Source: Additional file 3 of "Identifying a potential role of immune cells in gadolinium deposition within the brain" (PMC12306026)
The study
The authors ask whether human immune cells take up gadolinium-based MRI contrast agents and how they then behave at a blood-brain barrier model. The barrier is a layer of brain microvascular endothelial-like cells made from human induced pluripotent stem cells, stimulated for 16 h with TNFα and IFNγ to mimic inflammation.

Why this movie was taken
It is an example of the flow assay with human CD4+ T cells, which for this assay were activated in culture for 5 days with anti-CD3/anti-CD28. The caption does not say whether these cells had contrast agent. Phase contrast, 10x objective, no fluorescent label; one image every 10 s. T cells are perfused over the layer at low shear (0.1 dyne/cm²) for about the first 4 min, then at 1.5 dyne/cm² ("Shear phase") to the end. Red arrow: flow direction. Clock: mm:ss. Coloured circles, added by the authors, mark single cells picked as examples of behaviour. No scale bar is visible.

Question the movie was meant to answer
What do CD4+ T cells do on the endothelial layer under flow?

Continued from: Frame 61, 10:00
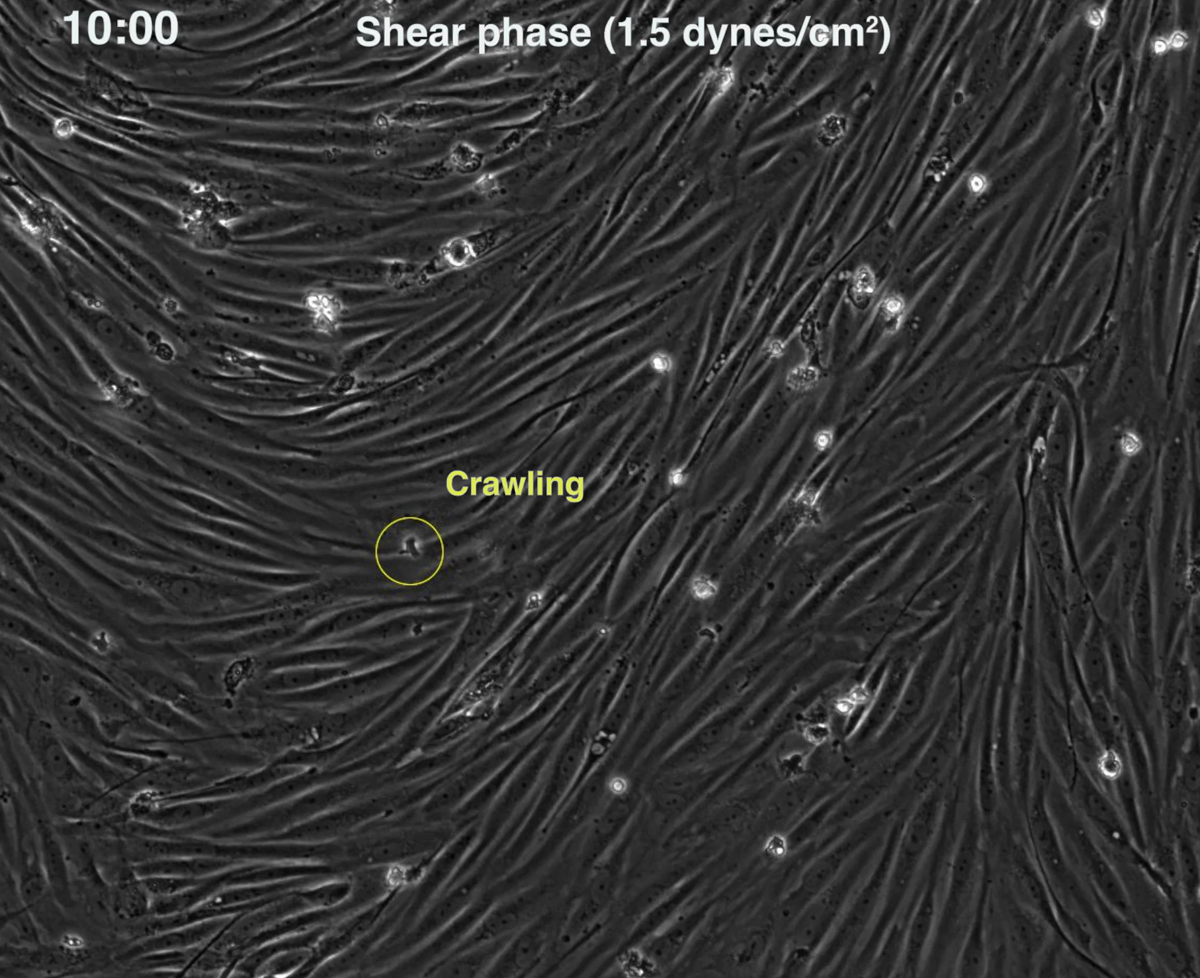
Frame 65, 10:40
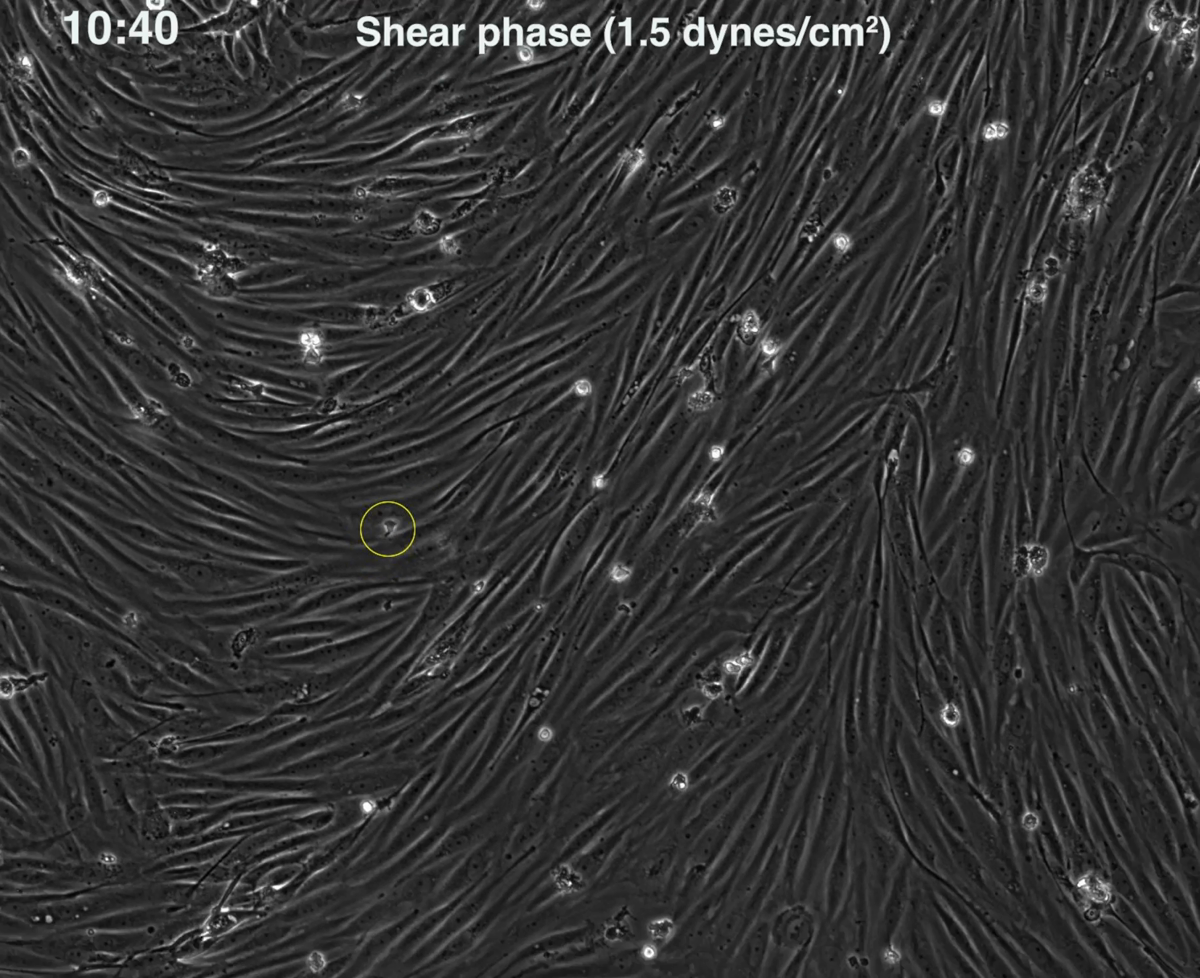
T cell migration under shear now shows different directions at once. Relative to the spindle cells, the circled cell advances a further two-thirds to one diameter in 40 s, against the flow and partly across their long axes. If it is about 10 µm wide, that is roughly 10–15 µm/min, reasonable for T cell crawling. Meanwhile a small elongated cell farther toward the central spindles slips about a third of its length along them, in nearly the opposite direction. Drag would carry both downstream, so actin-driven movement with LFA-1–ICAM-1 turnover is the better explanation, at least for the circled cell.

Spreading also runs both ways. A cell beside a granular body among the upper central-right spindles steadily dulls and becomes ragged, probably flattening, while one at the lower left contracts from a lobed shape into a bright, compact one.

The angular cell still probes in place, and no crossing step is visible. I see no clear detachment or endothelial gap, so adhesion remains strong even in non-migrating cells.

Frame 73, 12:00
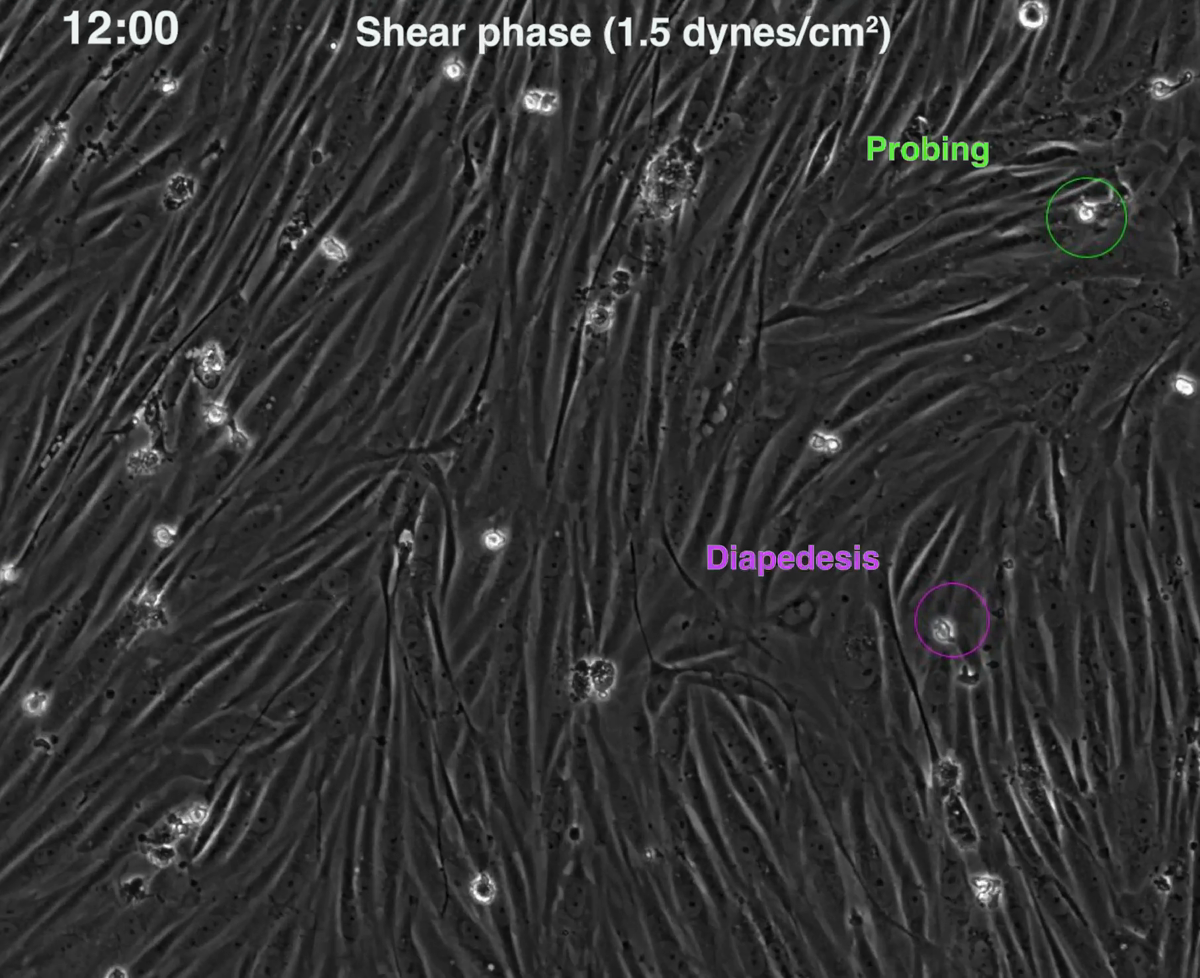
Most T cells keep their grip under shear, but one long-held bond fails. The lower central cell, round and nearly still since 02:40, has left its place at 10:50; a round cell about two and a half diameters downstream in that image is probably the same one, and it is gone by 11:00. Eight minutes of arrest without spreading was therefore still reversible. Meanwhile the crawling cell advances upstream by about half its diameter or slightly more by 11:30, and a cell beside a granular body among the central-right spindles turns ragged, extends a lobe, and shifts by roughly its own diameter around that body.

Two cells farther upstream come into view and are marked by the authors. The "Probing" cell holds its place, with a bright body. The thin bright arc beside it keeps its shape, so it is probably the border of an endothelial cell and not a T cell protrusion.

The "Diapedesis" cell also stays put; at 12:00 it is duller than most round cells but still visibly outlined. It may be flattening before crossing, but crossing would need a progressive loss of its bright halo as it slips under the endothelium, which is not yet shown. No endothelial gap is visible.

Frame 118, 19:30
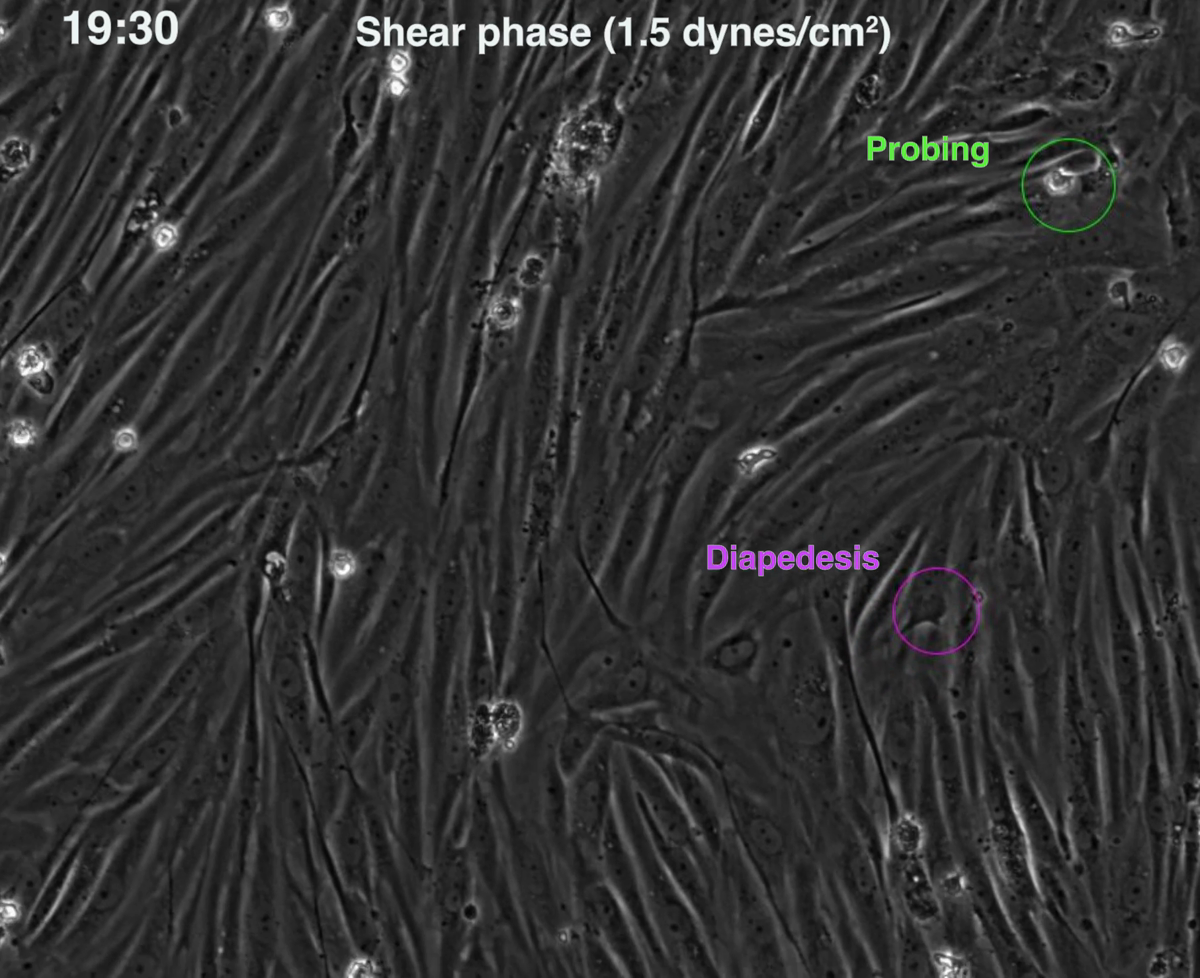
A T cell is now probably crossing the endothelium, so the "Diapedesis" label is supported. The marked cell is round and bright at 13:20, so its dullness at 12:00 was reversible and did not start the crossing. From about 14:50 the bright body shrinks while a flat, dark profile spreads beside it on the upstream side. Only a bright spot remains at 15:40, and by 16:10 that too is gone. The body probably squeezed through in about 1.5 min, driven by actin and myosin. The dark, lobed profile then travels about two diameters from the crossing point by 19:30, upstream and across the flow, which argues against detachment and for crawling beneath the layer. Phase contrast cannot distinguish a junctional from a transcellular route, and no lasting gap is visible.

The "Probing" cell alternately rounds and flattens, but stays put and above the layer. Below the crossing site, another T cell crawls about seven diameters along the spindle cells and past a granular body without crossing. Between the marked cells, near the upstream margin, a dark, flattened T cell leaves a touching bright partner from about 15:30 and crawls away over the layer. A left-hand cell turns ragged, then rounds up again, so protrusion alone does not commit a cell to crossing.

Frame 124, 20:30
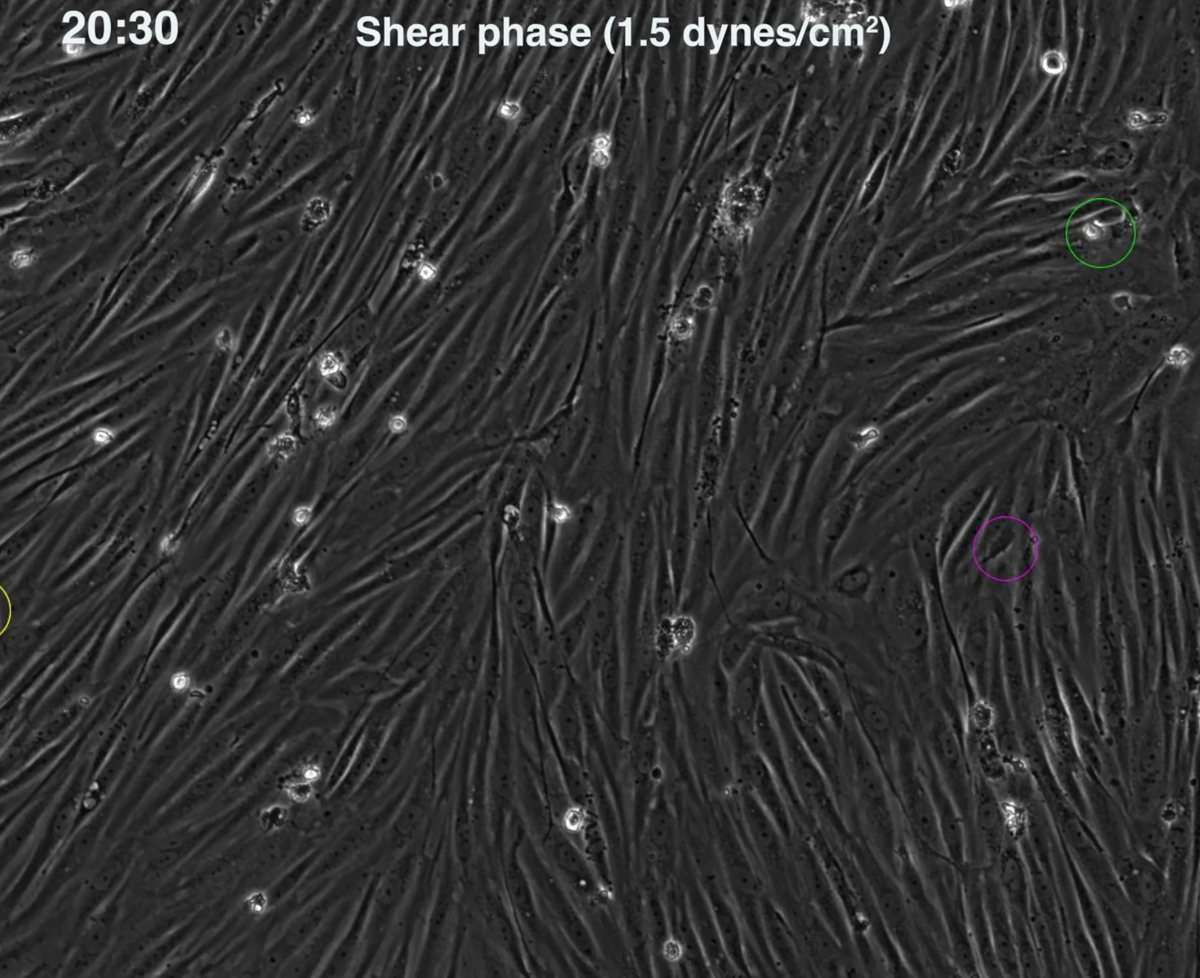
The T cell population stays firmly attached under shear, and the cell marked "Diapedesis" remains beneath the layer or embedded in it. Its bright body does not return; the flat, dark profile narrows into an oblique wedge whose trailing edge has edged slightly farther upstream. The T cell is probably reshaping as it moves in the tight space under the endothelium, which strengthens the crossing reading, although lower contrast in the widening view could exaggerate the narrowing.

The "Probing" cell keeps its bright body in place beside the unchanging endothelial border, so it is still sampling the surface without committing to cross. Just below it, the T cell that separated from its partner becomes low and elongated and shifts by about one diameter, continuing its crawl over the layer. The two-lobed cell between the marked cells becomes compact, then ragged, without travelling.

Among the left-hand spindles, the round cells I can follow keep their places, with no clear detachment. The additional cells on the downstream side enter with the widening view, so they do not show new capture. No endothelial gap is visible.

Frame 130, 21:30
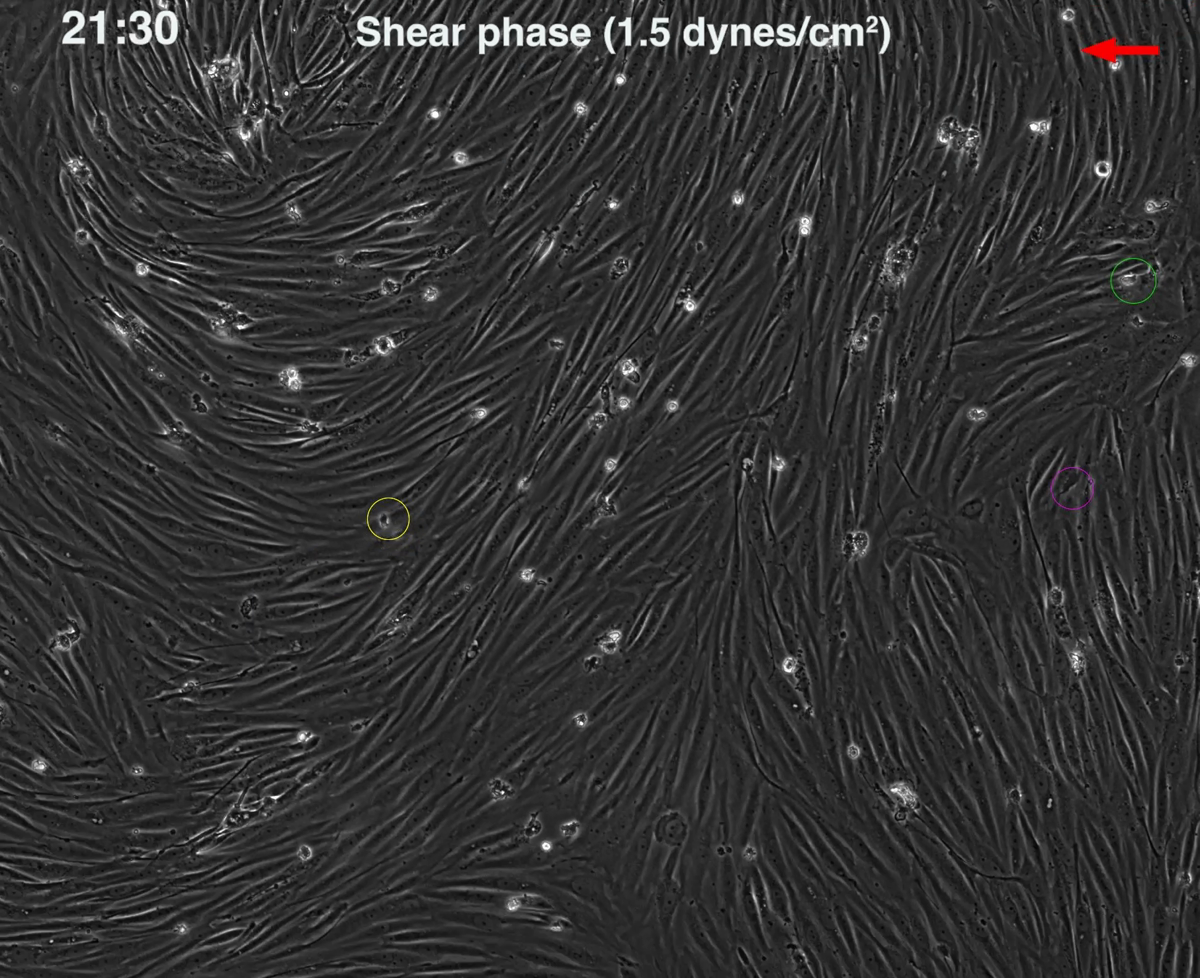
The "Crawling" T cell is still migrating on top of the endothelium and has not crossed. It comes back into view at 20:40 about three and a half diameters upstream of where it was last followed, so it travelled against the flow while out of view. Over the next 50 s it reverses and shifts by about one and a half diameters, mostly downstream and slightly across the flow. Drag may bias that step, but held round cells elsewhere on the layer stay fixed under the same shear, and its outline keeps changing while the body remains low and dull. Actin-driven crawling with turnover of LFA-1–ICAM-1 contacts therefore remains the better reading.

The "Probing" cell holds its place but looks lower and less bright by 21:30, probably another reversible flattening, although contrast falls in the wider view. At the "Diapedesis" site only the faint, dark profile remains, so that cell has not re-emerged.

The wider field shows many T cells still round and bright. Held does not mean committed: under this shear, most are neither crawling nor crossing. No endothelial gap is visible.

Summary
CD4+ T cells sample a cytokine-stimulated brain endothelial layer, and a minority progress from brief contact to firm adhesion, crawling or crossing. Before 01:00 the layer held only resident bodies; T cells then arrived in numbers. At 0.1 dyne/cm² most moved on within 10 s and some stayed only 10–20 s, but lasting captures built up steadily in the part of the field I could follow: two cells by 01:50, six by 02:30, ten by 03:10. The circled cell flattened from 04:00. At the rise to 1.5 dyne/cm² (05:00) nine of these ten held, as expected for strengthened LFA-1 and VLA-4 bonds, though no molecule was labelled; a round one let go at about 10:45. By 09:00 several cells had crawled. One advanced about five diameters against the flow; the circled cell first went downstream, then upstream, and at 25:00 lay about five diameters upstream of its landing site. Another cell probed in place. One lost its bright body between 14:50 and 16:10, leaving a flat, dark profile that moved on, as expected after crossing. Many T cells stayed round on an endothelium without visible gaps.

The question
Under flow, CD4+ T cells bind briefly and leave, or arrest, then hold, probe, crawl or occasionally cross. The movie answers this partly. Arrest is clear from 01:40–03:50 and from survival after the shear rise. Crawling is clear from 04:40 onward in one cell and from 05:20 in the circled cell. Probing is supported from 12:00 to 20:30. Diapedesis is probable for one cell (14:50–16:10), but phase contrast does not show its depth or route. Images every 10 s cannot resolve rolling or tethering. I followed only some cells, the view was enlarged on chosen regions and the examples were chosen by the authors, so frequencies are unknown. Without a comparison or known contrast-agent status, the movie cannot show whether gadolinium changes these behaviours.

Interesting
First, T cells repeatedly flatten and round up without travelling or crossing, and one that turned dark later brightened again. Adhesion and protrusion may therefore be separable from commitment to migrate. I am confident of the shape changes, less so of this meaning. Lifeact imaging with a LFA-1 activation reporter, plus ICAM-1 blockade, could test it.

Second, some polarized cells moved upstream, including the presumed crossed cell beneath the layer, while several round cells slid slowly downstream. In other work CD4+ T cells crawl upstream on ICAM-1 and downstream on VCAM-1 alone (PMC6527389), so both ligands may share the load here. Other crawlers went across or down the flow, so a bias is unproven. Tracking every cell with and without ICAM-1 or VCAM-1 blockade would test it.

Third, several T cells were held or moved beside granular resident bodies. If these are stressed or dying endothelial cells, they may present more adhesion molecules or chemokine, or simply shelter cells from flow. Confidence is low, because landings were not compared with chance. Annexin V, ICAM-1 and VCAM-1 staining with mapped landing sites, and inert beads as a control, would help.

